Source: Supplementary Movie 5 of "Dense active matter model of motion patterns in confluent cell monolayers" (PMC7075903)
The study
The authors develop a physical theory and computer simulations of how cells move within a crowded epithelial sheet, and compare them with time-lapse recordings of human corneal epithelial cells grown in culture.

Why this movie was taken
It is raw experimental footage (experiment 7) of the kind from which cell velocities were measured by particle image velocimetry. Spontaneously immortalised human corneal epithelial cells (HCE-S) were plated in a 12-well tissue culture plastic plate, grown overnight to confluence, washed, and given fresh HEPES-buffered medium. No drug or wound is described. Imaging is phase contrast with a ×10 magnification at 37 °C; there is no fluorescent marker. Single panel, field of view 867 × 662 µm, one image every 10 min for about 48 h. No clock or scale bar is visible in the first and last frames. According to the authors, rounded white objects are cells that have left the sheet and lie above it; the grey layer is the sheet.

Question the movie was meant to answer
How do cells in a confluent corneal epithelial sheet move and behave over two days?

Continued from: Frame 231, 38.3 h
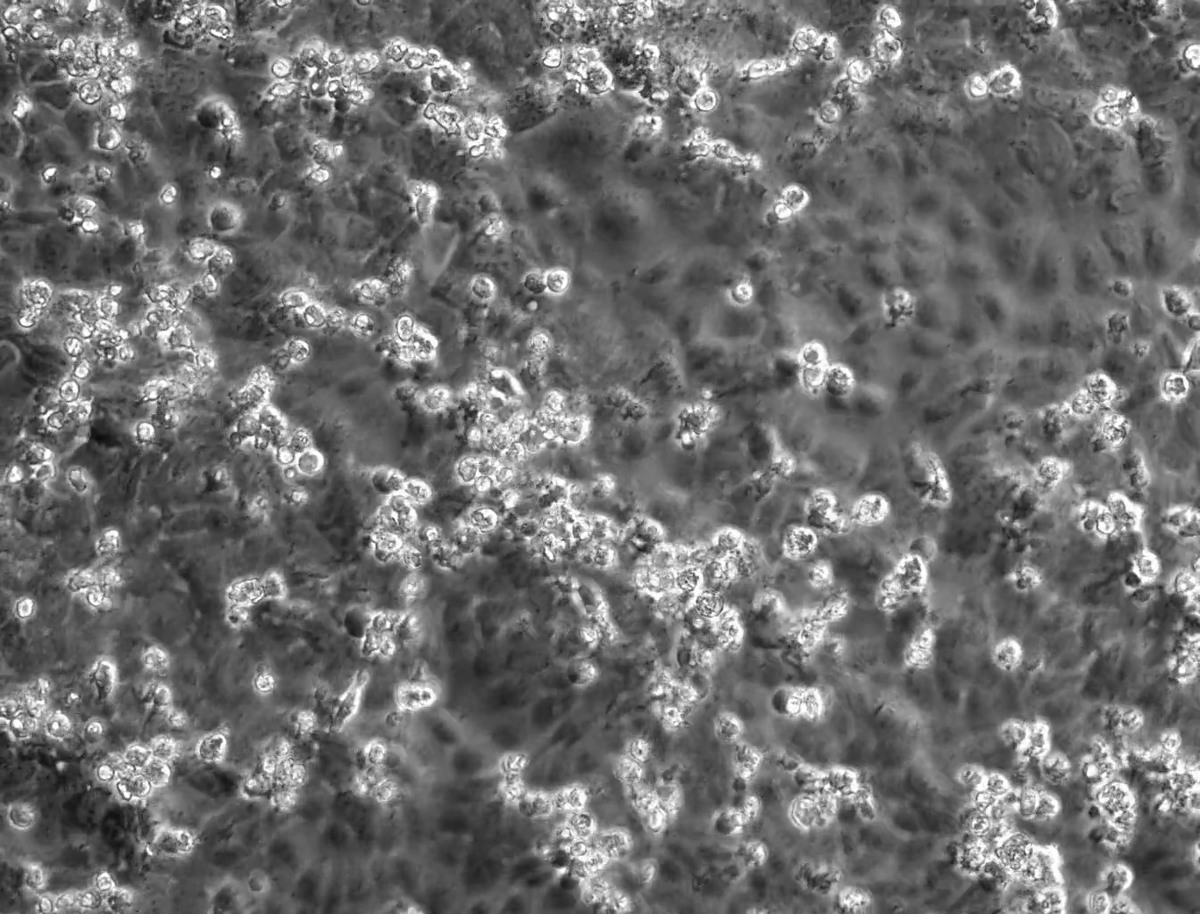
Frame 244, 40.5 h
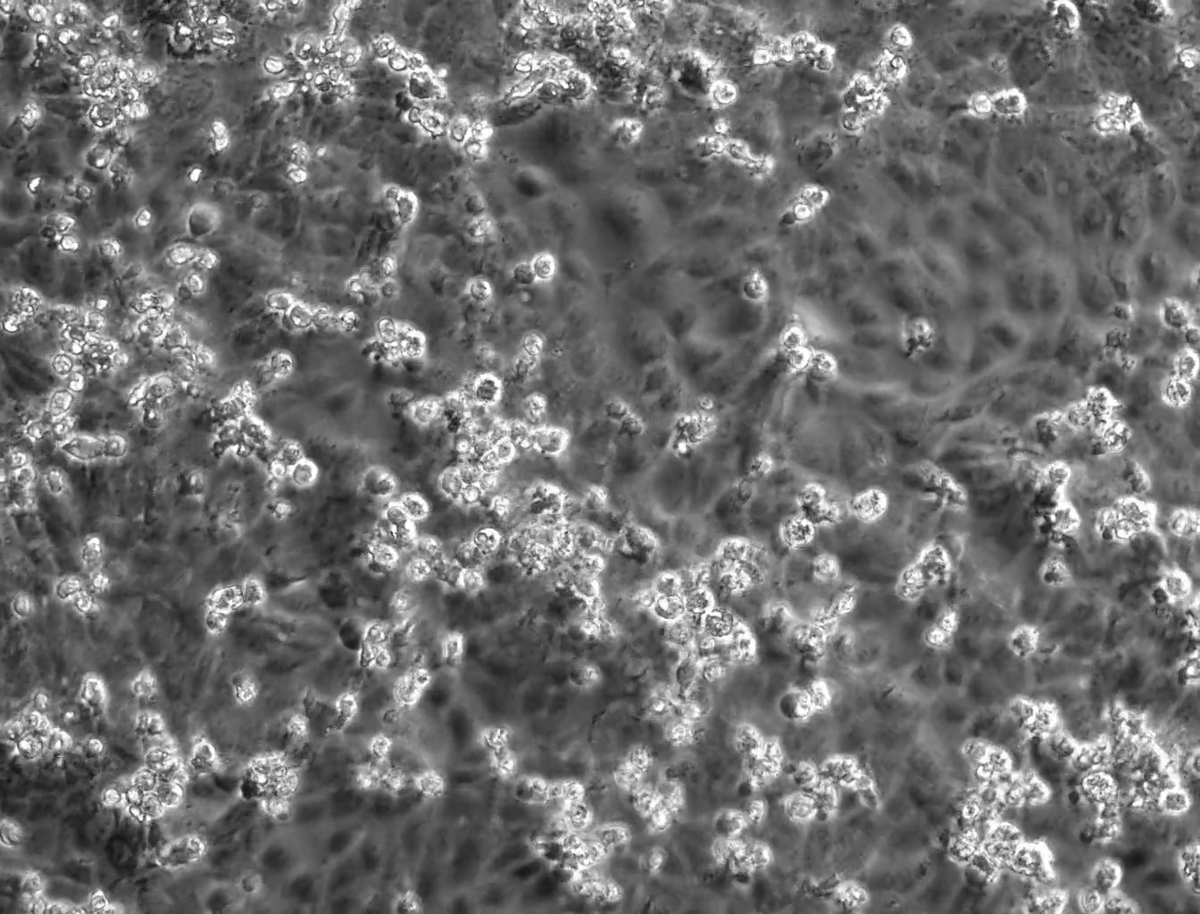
The sheet now concentrates tension around the rounded group right of the central mass. This group moves about 19 µm up and leftward, while a rider farther right moves about 23 µm down and rightward. Between them and toward the right-hand clusters, flattened cells elongate and fine striations develop from about 39.3 h, sharpening into a tent-like convergence beneath the group. Cells probably align as actomyosin pulls through their junctions, although local lifting could create similar lines. Much of the resolved patch above stays polygonal, so this strain is local.

Weak attachments keep failing. The long-lived strands at upper centre and lower left both shorten, so the anchors I inferred held for hours but then gave way. At left, an elongated body lifts by 39.3 h and persists. At upper left, one smooth cell gives way to a small refractile body, while the other remains round and undivided, favouring detachment or swelling over mitosis. No bare gap appears.

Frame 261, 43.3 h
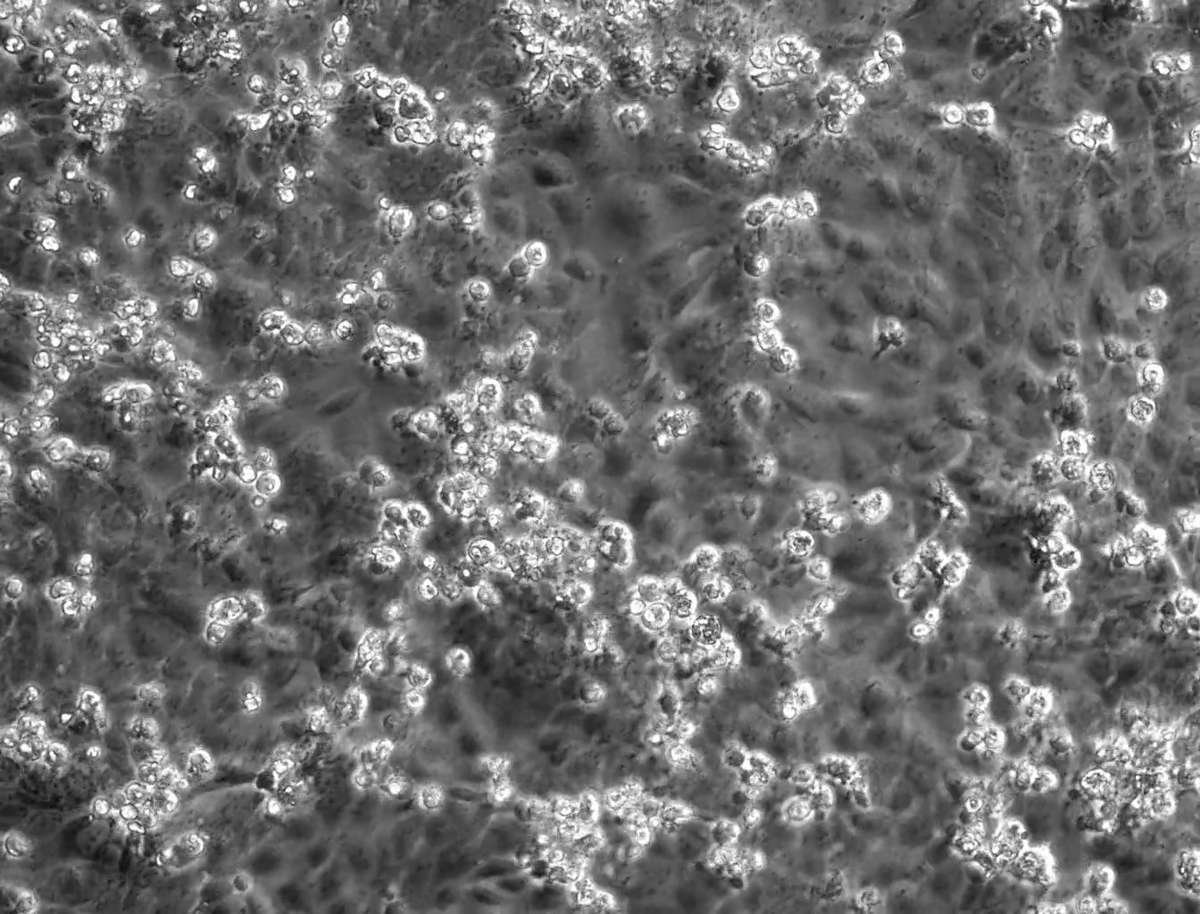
The sheet releases the tension gathered beneath the rounded group right of the central mass. The converging striations fade by about 42.0 h as the group moves roughly 24 µm leftward. Riders farther up and right also move about 20–30 µm leftward, several downward too, while those below the group barely shift. The rightward stretching of the upper-right patch has therefore reversed; its cells now look narrower and less cleanly outlined, probably from crowding.

As tension shifts, weak attachments fail quickly. Beneath the right-hand clusters, a strand stands out at 41.5 h and has become a rounded cell by 42.0 h. Above the former tent, a branched strand at 42.3 h becomes a row of rounded, linked cells by 42.8 h. At lower left, however, a taut edge between clusters persists from about 41.5 h, so its ends probably still hold.

The remaining smooth cell at upper left gives way to a small refractile body without visible division, favouring detachment or death. No bare gap appears.

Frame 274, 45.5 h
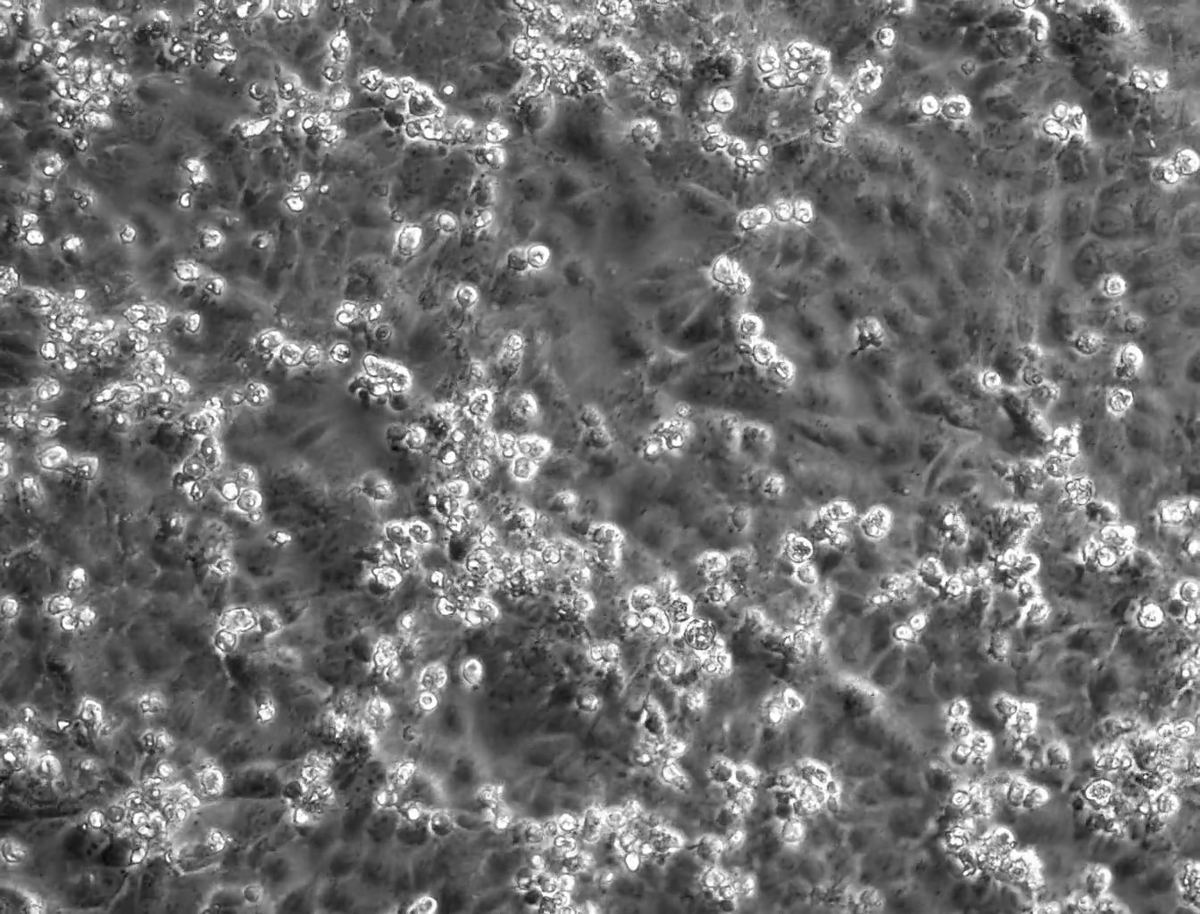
The sheet keeps flowing leftward on its right side and crowding against cells that barely move, so compression is probably building there. In 2.2 h, most riders from the upper right down to the right-hand clusters travel about 15–30 µm leftward, while those just right of the central mass shift only about 5–10 µm. Left of the mass, two clusters move about 15–20 µm downward, so local flows remain independent.

Where the flow slows, a dark patch beside the right-hand clusters gives way to a strand by 44.8 h, then to a row of rounded, linked cells bridging two clusters. Farther down and left, a diagonal ridge brightens by 45.5 h, probably a new buckle.

Tension persists alongside this. At upper centre, cells line up toward a strand at 44.0 h, which shortens to a compact clump by 44.3 h. Above the right-hand clusters, a dark fold with branched ends appears at 43.7 h; a round cell forms at its tip, but the dark body remains, probably still anchored. No bare gap appears.

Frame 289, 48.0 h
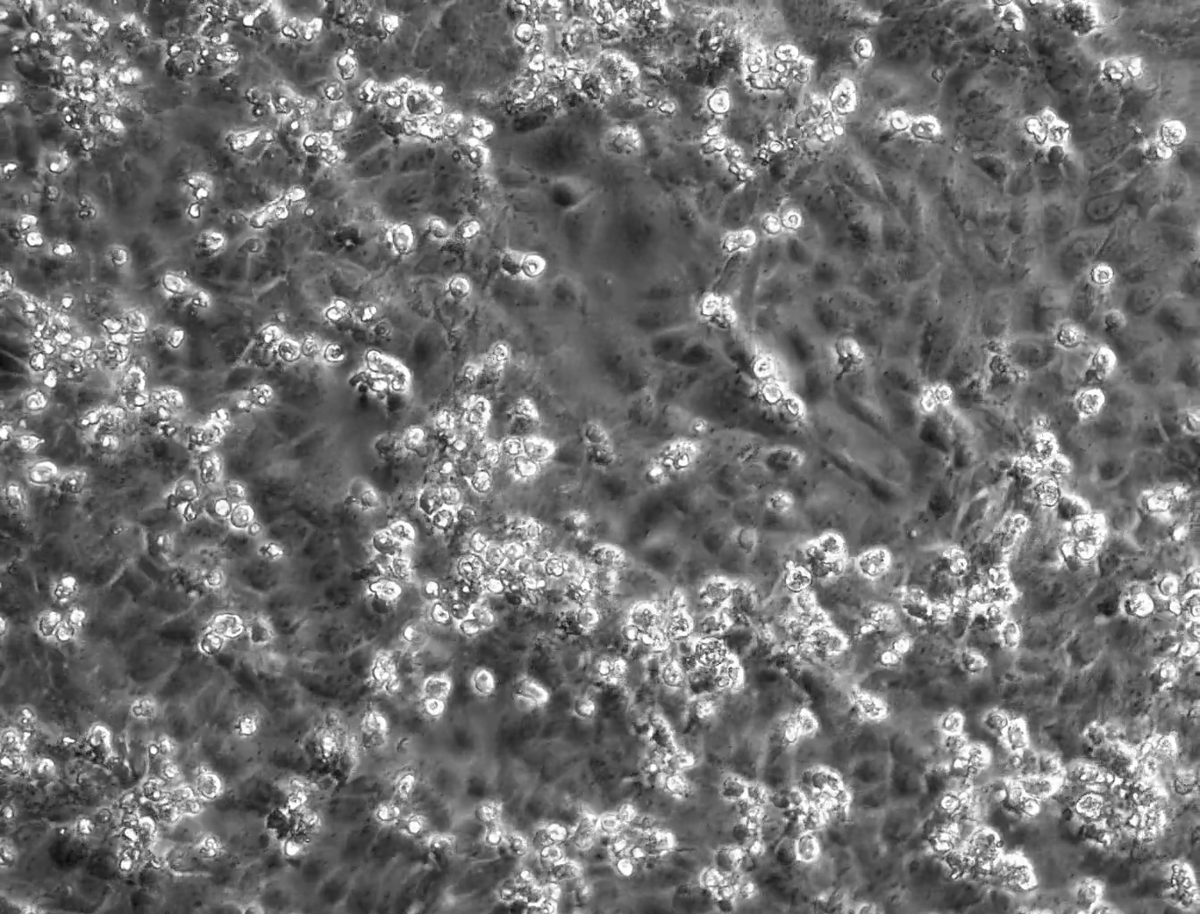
The sheet is still crowding from the right, but cells that barely moved near the central mass are now yielding downward. Over 2.5 h, riders on the right mostly drift about 10–25 µm leftward, while those just right of the mass move roughly 20–28 µm down. Between these flows, flattened cells become elongated and aligned diagonally, probably because they are compressed across that axis and stretched along it.

The diagonal ridge supports the buckling guess: it lifts into a refractile fold by 46.3 h and compacts into a clump by 46.7–47.2 h. Above the right-hand clusters, the branched fold disperses by about 46.7 h, so its anchors gave way, yet curved striations develop lower down and persist, suggesting tension has moved there.

Another refractile cell appears below the mass at 47.2 h, probably shed. No bare gap appears: after two days, the sheet still remodels through transient local flows rather than jamming, while cells probably keep leaving it.

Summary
The epithelium acts as a closed, active sheet. In epithelia generally, cells crawl on integrin adhesions while cadherin junctions and actomyosin pass forces to neighbours. Here the layer and the cells riding on it moved together in local flows. Net drift was only about 1 µm/h for the first 6 h, rose to about 5 µm/h by 12–16 h, and then stayed near 5–7 µm/h, with patches reaching 12–15 µm/h.

Few rounded cells lay above the layer at 0 h. A ridge gathered into rosettes within 3 h. At 12–16 h the upper part moved rightward and the lower part leftward, and convergence between them accompanied a dark fold, which failed into linked cells by 19.8 h. From 21 to 26 h the right side surged upward. From 24 to 30 h, strands and folds retracted into rows of rounded cells, mostly beside resolved patches. On the right, cells stretched from about 33 to 38 h, tension focused at 40.5 h, and leftward crowding followed. Overlying cells and granular material spread from about a tenth of the field at 0 h to nearly two-fifths by 32 h, then changed little. Probably compression and tension build locally and release where adhesion is weak, while the remaining cells spread to keep the sheet closed.

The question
The movie answers it largely for motion. Cells in the sheet move without a wound, in coherent patches roughly 100 µm across: neighbouring regions converge, separate and reverse (12–16, 22.8–24.7, 29.8–33.8 and 43–48 h). Direction is mostly forgotten within one to three hours, although the right-hand surge lasted about five. There is no lasting common direction and no clear arrest. Cells also deform, becoming resolved polygons at 38.3 h and elongated at 48.0 h, while rounded cells accumulate (0.0, 19.8, 28.5 and 32.0 h). No bare gap appeared. Several smooth, swollen cells collapsed without dividing (25.5, 31.2 and 38.8 h), which suggests lysis. The movie does not show forces or junctions, and neighbour exchange could not be followed. I saw no unambiguous division, and extrusion, peeling and death remain hard to separate.

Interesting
1. Lifted strands often become rows of linked, rounded cells (26.5, 29.3 and 42.8 h). Substrate grip may fail before cell–cell contacts, or a superficial layer may be peeling from a basal one. The pattern is fairly certain, the cause uncertain. Confocal imaging of E-cadherin, integrin and layer-specific keratins would distinguish these.

2. Rounded cells gather into masses, while the upper-right patch stays sparse (38.3 and 48.0 h). In other epithelia crowding triggers live-cell extrusion (PMC12571905), so converging flow may promote shedding, or it may merely collect shed cells. Confidence is moderate to low. Nuclear tracking with a death reporter, followed by washing off loose cells, could test whether new losses follow compression.

3. Overlying cells build up mainly between about 16 and 32 h, after the sheet has sped up, yet the sheet stays closed. Faster flow may loosen cells, or both may follow recovery from the medium change; the later plateau may mean that loss slows, or only that clusters overlap. Spreading, division or an initial surplus could keep the sheet closed. Timing and closure are fairly certain, the mechanism unknown. Live nuclear counts, EdU labelling and blocking division would separate these.

